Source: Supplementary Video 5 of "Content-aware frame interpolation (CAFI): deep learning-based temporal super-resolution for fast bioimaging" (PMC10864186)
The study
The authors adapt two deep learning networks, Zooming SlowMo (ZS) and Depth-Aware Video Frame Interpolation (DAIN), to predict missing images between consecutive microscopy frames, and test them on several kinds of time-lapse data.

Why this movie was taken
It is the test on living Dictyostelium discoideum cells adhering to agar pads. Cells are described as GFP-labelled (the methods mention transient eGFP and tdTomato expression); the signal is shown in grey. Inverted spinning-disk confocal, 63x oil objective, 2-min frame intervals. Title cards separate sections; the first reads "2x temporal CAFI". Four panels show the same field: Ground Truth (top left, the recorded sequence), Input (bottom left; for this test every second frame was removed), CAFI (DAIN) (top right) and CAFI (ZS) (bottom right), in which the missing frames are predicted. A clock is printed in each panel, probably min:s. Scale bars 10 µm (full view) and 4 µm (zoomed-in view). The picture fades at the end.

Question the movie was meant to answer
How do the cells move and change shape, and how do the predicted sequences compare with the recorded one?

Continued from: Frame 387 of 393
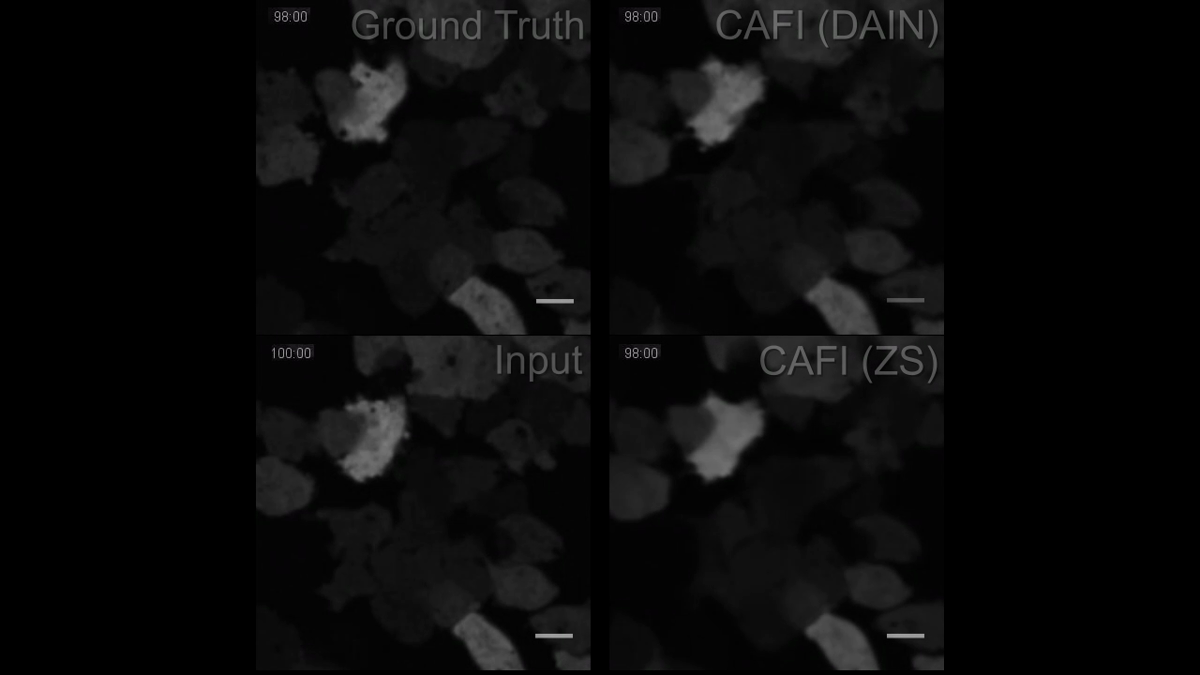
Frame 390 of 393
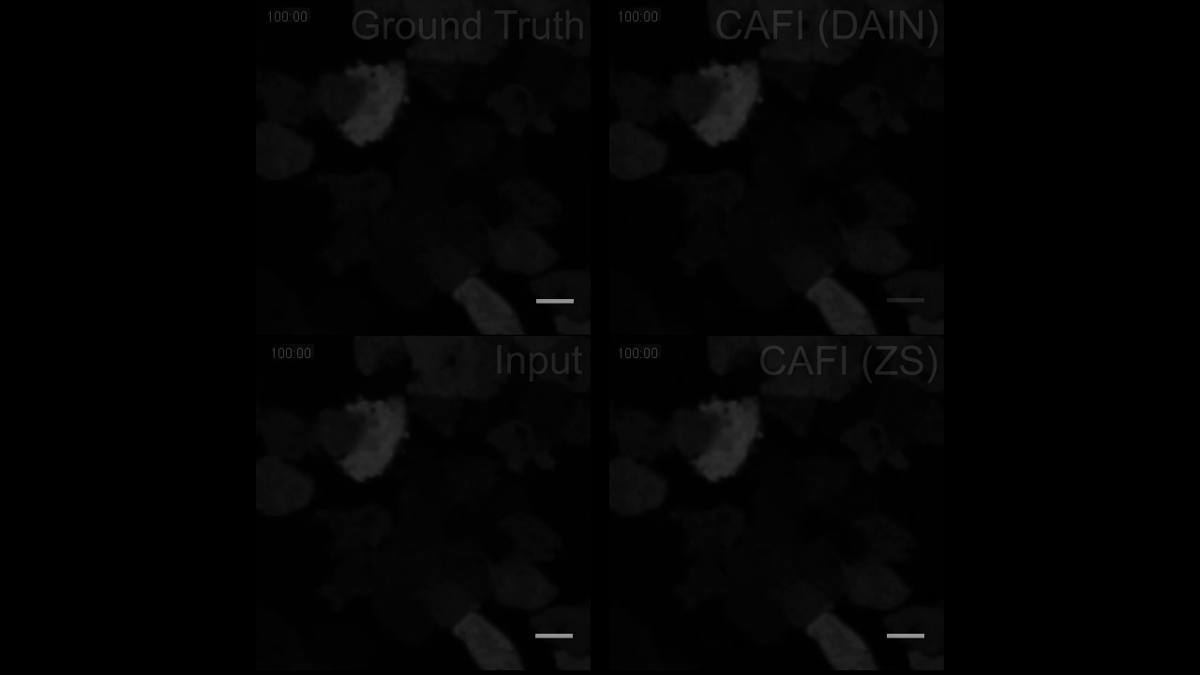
The very bright amoeba settles against its dim neighbour as a crescent. Between 98 and 100 min its free side becomes a smoother, convex arc with only small bumps, while the rounded neighbour sits in its hollow. Myosin II tension probably rounds the outer cortex after the competing fronts collapsed. A narrow band of intermediate brightness remains along part of the contact, but the neighbour stays distinct and open on its far side, still favouring overlap over fusion or completed engulfment. A vacuole near the bright cell's lower end disappears, by discharge or by leaving the section.

A dim cell just below loses its points and becomes a smooth oval, while the rod-shaped cell barely moves, so neighbours are not changing in step. No streams formed within 100 min, though that does not establish developmental state.

All panels agree because this image was retained, so it does not test prediction. The dimming is the fade-out.

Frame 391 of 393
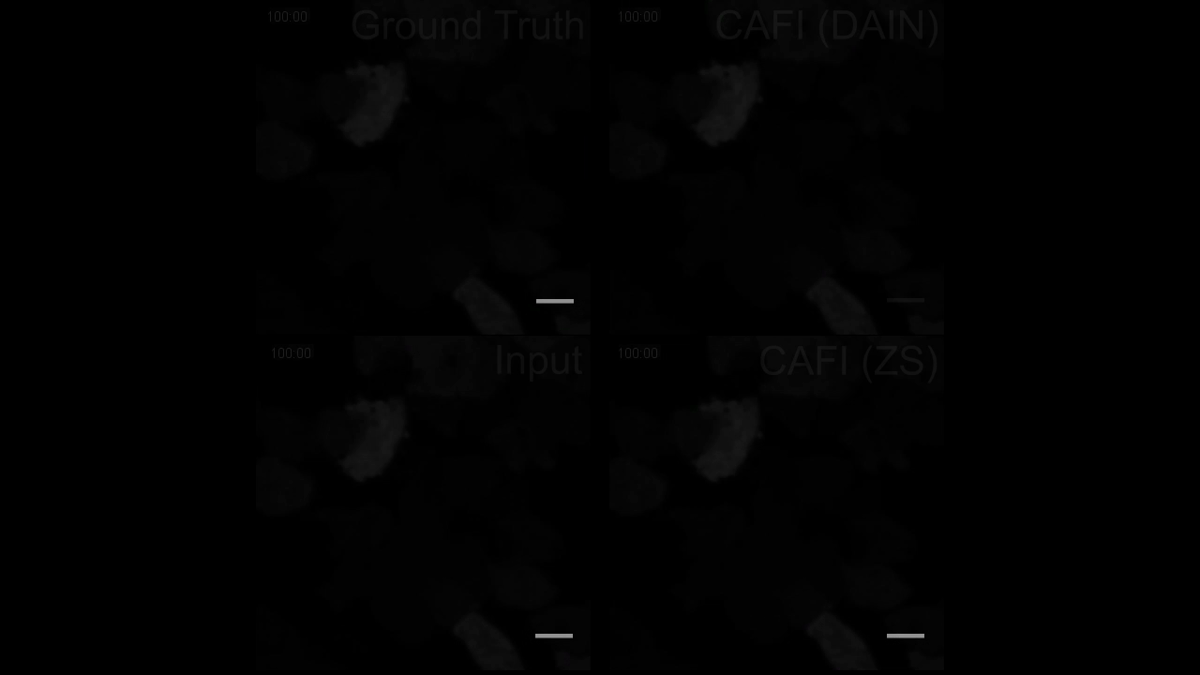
The amoebae do not move or change shape here: the clock still reads 100:00, every outline matches the previous image, and the falling brightness is the closing fade, not loss of GFP or dying cells.

The very bright cell is still a crescent around its dim, rounded neighbour, with a few small dark spots, probably vacuoles, near its upper end. The neighbour keeps its own lower brightness and is not enclosed on its far side, so this last view still favours pressing or overlap over fusion or completed engulfment, without showing how the contact ends.

The faint cells in the middle of the field merge into one broad, lobed area with no clear internal borders. They are probably several weakly expressing cells packed or overlapping, but a cytoplasmic signal this dim cannot separate them. That crowding is not evidence of aggregation, since no stream leads into it.

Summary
*Dictyostelium* amoebae crawl, in other work, by pushing out Arp2/3-actin pseudopods while myosin II contracts the rear and sides. Here GFP, apparently cytoplasmic, reports cell bodies and excludes vacuoles; actin and myosin roles are inferred. Over 100 min the crowded cells mostly rebuilt their outlines, with modest net travel: cells that could be matched between images shifted by a median of roughly 0.4 µm per minute, and about nine in ten still overlapped their own outline after 2 min. This matching favours slow cells. A spiky cell stayed within 1 to 2 µm of its place from 52 to 84 min while its points came and went. When one front lasted, cells turned: the brightest grew a side arm from 8–10 min and by 24 min had emptied its old rear into it. The same cell grew another flank arm at 86–92 min, withdrew it and ended as a crescent against a neighbour; at 96 min it lay only about 6 µm from its start. A marginal cell formed a deep U around a dim body (36–38 min), refilled it by 44 min, then crawled about 6 µm with vacuoles at its back (48–58 min). Contacts were mostly transient, and no streams formed.

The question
The movie partly answers it. The recorded cells move by repeated protrusion, retraction and occasional repolarisation, seen in the full view at 0–20 min (frames 81–110) and enlarged at 8–24 min (frames 264–276) and 48–58 min (frame 327). Both networks usually recover cell position and broad turns, but lose pointed pseudopods, vacuoles and changing contacts. At 58 min they soften the bright cell's edge and draw false bridges between lower cells, more strongly in DAIN; ZS tends to smear. Only predicted times test this; retained images at 4 and 100 min match by design. In the displayed images, predicted frames correlate with the recording at about 0.93 for ZS and 0.92 for DAIN, against 0.91 for simply averaging the two neighbouring images. ZS is ahead by a hair, but it keeps less fine detail (about 74% of the recorded fine contrast, DAIN 86%, in the full view), and such scores reward blur. For cell shape neither is a clear winner. Two-minute sampling hides faster protrusions.

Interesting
First, vacuoles gathered at the marginal cell's rear, and large ones alternated with clusters of small ones (48–58 min). This could be contractile vacuole filling and discharge linked to polarity; such vacuoles sit at the rear of migrating cells in other work (PMC9344532). I am moderately confident of their rear position, but less of discharge, because a vacuole can empty in under two minutes (PMC7262877) or leave the section. Dajumin-GFP with volumetric imaging every few seconds would test it.

Second, cells wrapped around dim neighbours without completed engulfment (28–44 and 94–100 min). This could be crawling over, contact-guided protrusion or failed phagocytic-like uptake. I am confident of the wrapping, but not its cause. Mixing differently labelled cells, with a PIP3 or actin reporter and z-stacks, would separate these.

Third, similarly bright cells repeatedly packed into one outline and parted, which can mimic division. One pair met at 54 min, formed a body of about 55 µm² and parted at 66–68 min into two of about 25 µm² each; another, two bodies already at 56 min, pressed together at 68–78 min, parted by 84 min and overlapped again with a visible seam. Overlap is the likelier reading, with moderate confidence for the first pair and more for the second. Histone and membrane markers would show whether any of these cells divided or fused.

